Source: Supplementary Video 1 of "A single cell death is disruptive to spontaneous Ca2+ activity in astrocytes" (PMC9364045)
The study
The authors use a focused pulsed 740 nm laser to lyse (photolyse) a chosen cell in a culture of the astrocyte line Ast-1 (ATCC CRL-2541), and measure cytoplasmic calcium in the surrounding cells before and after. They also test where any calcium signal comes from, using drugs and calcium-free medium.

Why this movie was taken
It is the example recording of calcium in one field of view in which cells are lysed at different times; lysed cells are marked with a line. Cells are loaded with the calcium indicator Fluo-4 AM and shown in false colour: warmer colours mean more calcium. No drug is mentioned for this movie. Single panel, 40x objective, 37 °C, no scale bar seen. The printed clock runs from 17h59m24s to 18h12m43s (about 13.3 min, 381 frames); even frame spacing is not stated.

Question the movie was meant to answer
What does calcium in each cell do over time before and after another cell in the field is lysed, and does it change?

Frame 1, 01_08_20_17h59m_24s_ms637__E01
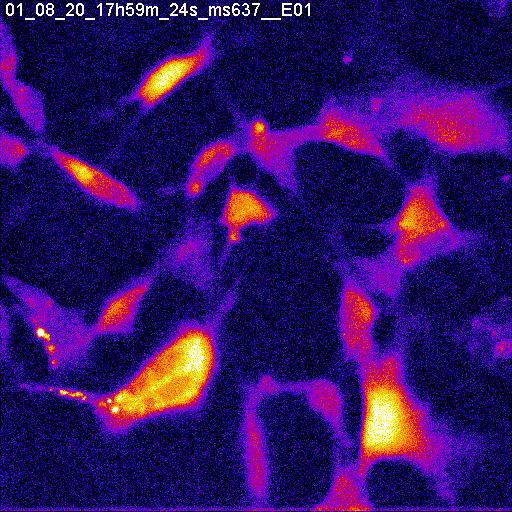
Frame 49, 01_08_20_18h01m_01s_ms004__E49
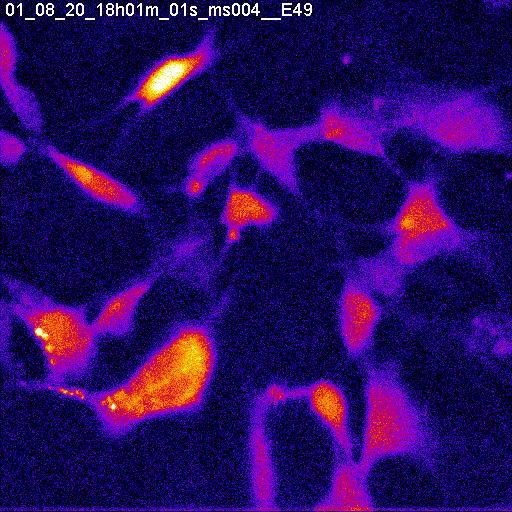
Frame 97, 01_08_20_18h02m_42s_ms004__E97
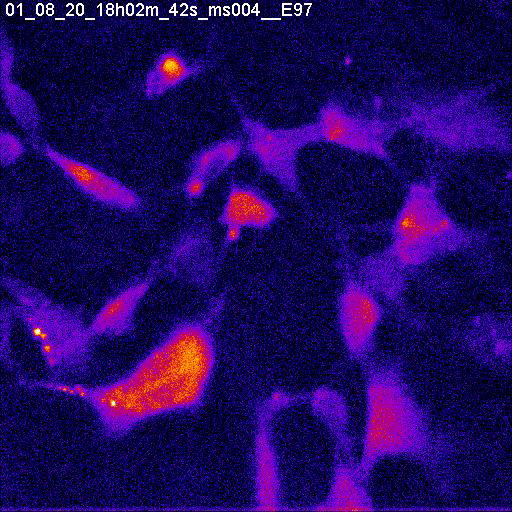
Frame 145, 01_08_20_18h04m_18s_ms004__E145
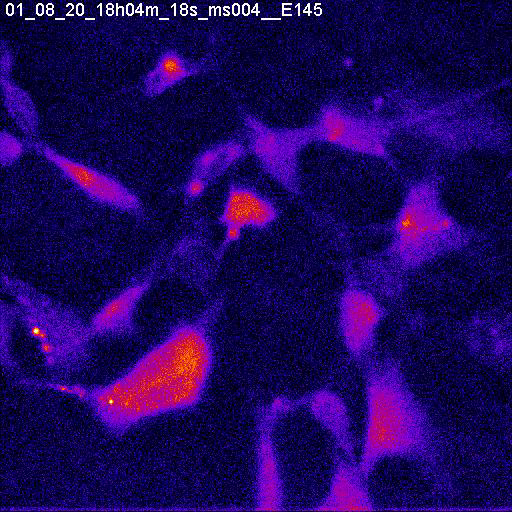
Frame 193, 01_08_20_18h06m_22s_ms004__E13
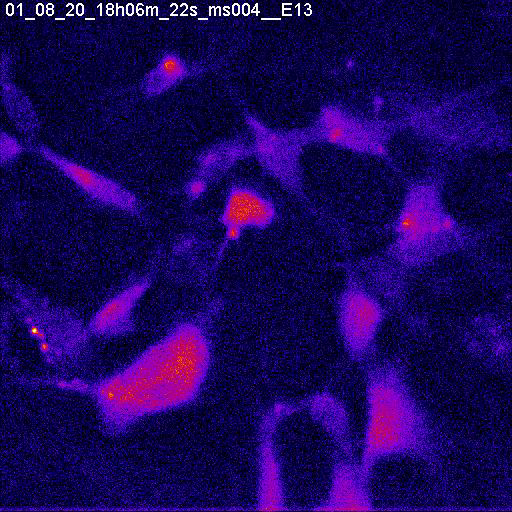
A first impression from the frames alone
The first lysis appears to reset the phase of a roughly 48 s calcium oscillator. Logged beats near 17:59:33, 18:00:23 and 18:01:13 are about 50 s apart. The next beat was due near 18:02:03, but the cell is dim at 18:02:02 (frame 77). It is instead raised during the lysis response at 18:01:40 (frame 66), and it beats again near 18:02:32, 18:03:20, 18:04:06 and 18:04:50, with intervals shortening slightly as amplitude falls. The 18:02:32 beat comes about one period after the evoked rise, as if the released signal restarted the cell's cycle. A reset is known to be possible when an evoked store release forces the same refilling and IP3-receptor recovery that set the spontaneous period. That this happened here is inference from one cell and one event. It would mean a dying neighbour can change the timing of later signalling as well as add one transient.

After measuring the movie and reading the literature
One cell's calcium rhythm shifts after neighbour dies
After a neighbouring cell was burst with a laser, one regularly pulsing astrocyte gave its next calcium pulse about 14 seconds early and then kept its usual 47-second spacing counted from that pulse; it is the only clean case among nine pulsing regions that responded, and that the burst caused the shift is likely but not proven.

The tests that would prove a reset (lysis at many phases, an unlysed control recording, ATP block in this cell) cannot be run on this single movie. What follows is one cell and one lysis, the clearest of 11 oscillating regions.

The observation holds. The right-margin astrocyte spikes at 28, 80 and 123 s after 17:59:00. Lysis falls between 143 and 150 s. The cell rises at 157 s, then at 205, 252, 299 and 342 s. The interval across lysis is 33 s; the other six are 43-52 s. Nothing appears at the old due time, and later spikes align with the early one: the rhythm moved forward about 13 s, a third of a cycle. Region choice, colour handling and drift do not change this.

Lysis probably triggered the early spike. Fifteen other regions predict arrival at 156.7 s; it fired at 156.6 s. But that prediction spans +/-7 s, which an undisturbed beat would meet 10-16% of the time, and the shortening of the two pre-lysis intervals, continued, predicts 35 s. That trend also predicts a still shorter next interval, and 48 s followed. From pre-lysis intervals alone the early beat is not significant. A lower-left cell beat early without an evoked rise.

If it was triggered, the shift is ordinary. The evoked spike has normal width, and its height sits on the cell's existing run-down curve. In published models each spike starts recovery and the next interval counts from it. ATP, IP3 and store recovery are inferred for this cell; the source paper's drugs support them for evoked transients generally.

The effect does not generalise. Among nine responding oscillating regions, one restarted cleanly after one native interval, one (top-right) is ambiguous, four waited 1.3 to 3.5 times longer, and three showed no later beat by 400 s. That agrees with the authors' slower, smaller or lost oscillations. Two fast oscillators were already slowing before lysis and this cell's amplitude was already falling, so part of that disruption may be run-down.

The paper does not discuss phase. Some Fig 1A traces resume at similar spacing, but cell 8's evoked peak is late, not early. The nearest opened precedent is in stem cells: mild electric pulses evoke a normal-looking spike and the native rhythm continues, while stronger pulses pause or stop it. What remains new is a single measured advance after another cell's lysis: modest, plausible, unreplicated.

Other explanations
1. Early spontaneous beat, later beats counting from it. FOR: trend continuation predicts 35.0 s (33.4 seen); two pre-lysis intervals only; an undisturbed beat falls in the arrival window with probability 0.10-0.16. AGAINST: the match to the field-wide wave, and the immediate return to 48 s. About 18%.
2. Evoked transient added to an untouched clock. AGAINST: beats expected near 170 and 216 s are absent; one came at 204.6 s. Simulated probability 0.0004-0.03 for a fixed clock, 0.008-0.08 for jittered intervals, so jitter is not excluded firmly. About 9%.
3. Lysis-induced slowing. Fits most other regions, not this one (47.6 s before, 46.4 s after). About 4%.
4. Imaging artefact. Drift under 1 px by frame 100, 2.5 px at the end; local background flat; rise delayed and cell-shaped. About 1%.
Figures are judgements.

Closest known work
Nearest: PMC5397732 (opened). In Fluo-4-loaded oscillating mesenchymal stem cells a 300 V/cm pulse evokes a spike like spontaneous ones at any stage of the cycle, then oscillations continue at their own rhythm; stronger pulses pause or stop them. Same three outcomes as here. Differs: electric pulse, other cell type; phase before/after not quantified in the passages read. Left as new: one measured advance after lysis of another cell.
- PMC9364045 (source, opened): same experiment; slowing and cessation, no phase.
- PMC10754692 (passages read): spike model with reset at firing and intervals lengthening through store depletion. Predicts this timing logic.
- PMC2917103 (passages read): spontaneous astrocyte spikes, about 20 s recovery plus random waiting; permits a 33 s interval without any trigger.
- PMC12341962 (passages read): points to the IP3-pulse protocol of Sneyd et al. 2006, which I did not open.
- PMC5317010 (passages read): refractory periods and re-excitation in fly discs; no phase test.
Ten searches found no direct report of phase shift by neighbour lysis.

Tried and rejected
- General one-period restart: rejected. Of 9 responding oscillating regions (hand-placed; neighbours may be connected), evoked-to-next divided by earlier mean is margin 1.01; top-right 1.2 (28 s vs mean 23, last 27; its own beat overlaps lysis); bottom-middle 1.29; spindle 1.74; upper-left 1.79; left 3.48; three show no later beat by 400 s. The stopped three include one (right triangle) with a weak second pre-lysis beat.
- Missed small beats: spindle, upper-left and the three stopped regions show at most 2-5 units in the due window, while the margin cell shows 16. Beats of a few units cannot be excluded.
- Universal response: 2 of 11 oscillating regions (lower-left, later-lysed cell) show no clear evoked rise. Lower-left nevertheless beat early (53 vs 84 s) without one, so an early beat alone does not prove triggering.
- Selection: this cell was picked as the clearest of 11; p-values are not corrected for that.
- Second lysis as replicate: a small bump near 547 s, no later beats; the shifted lattice also falls near 541 s. Unusable.
- Amplitude loss as a lysis effect in this cell: unsupported; dF/F0 was already 7.6, 5.1, 3.7.

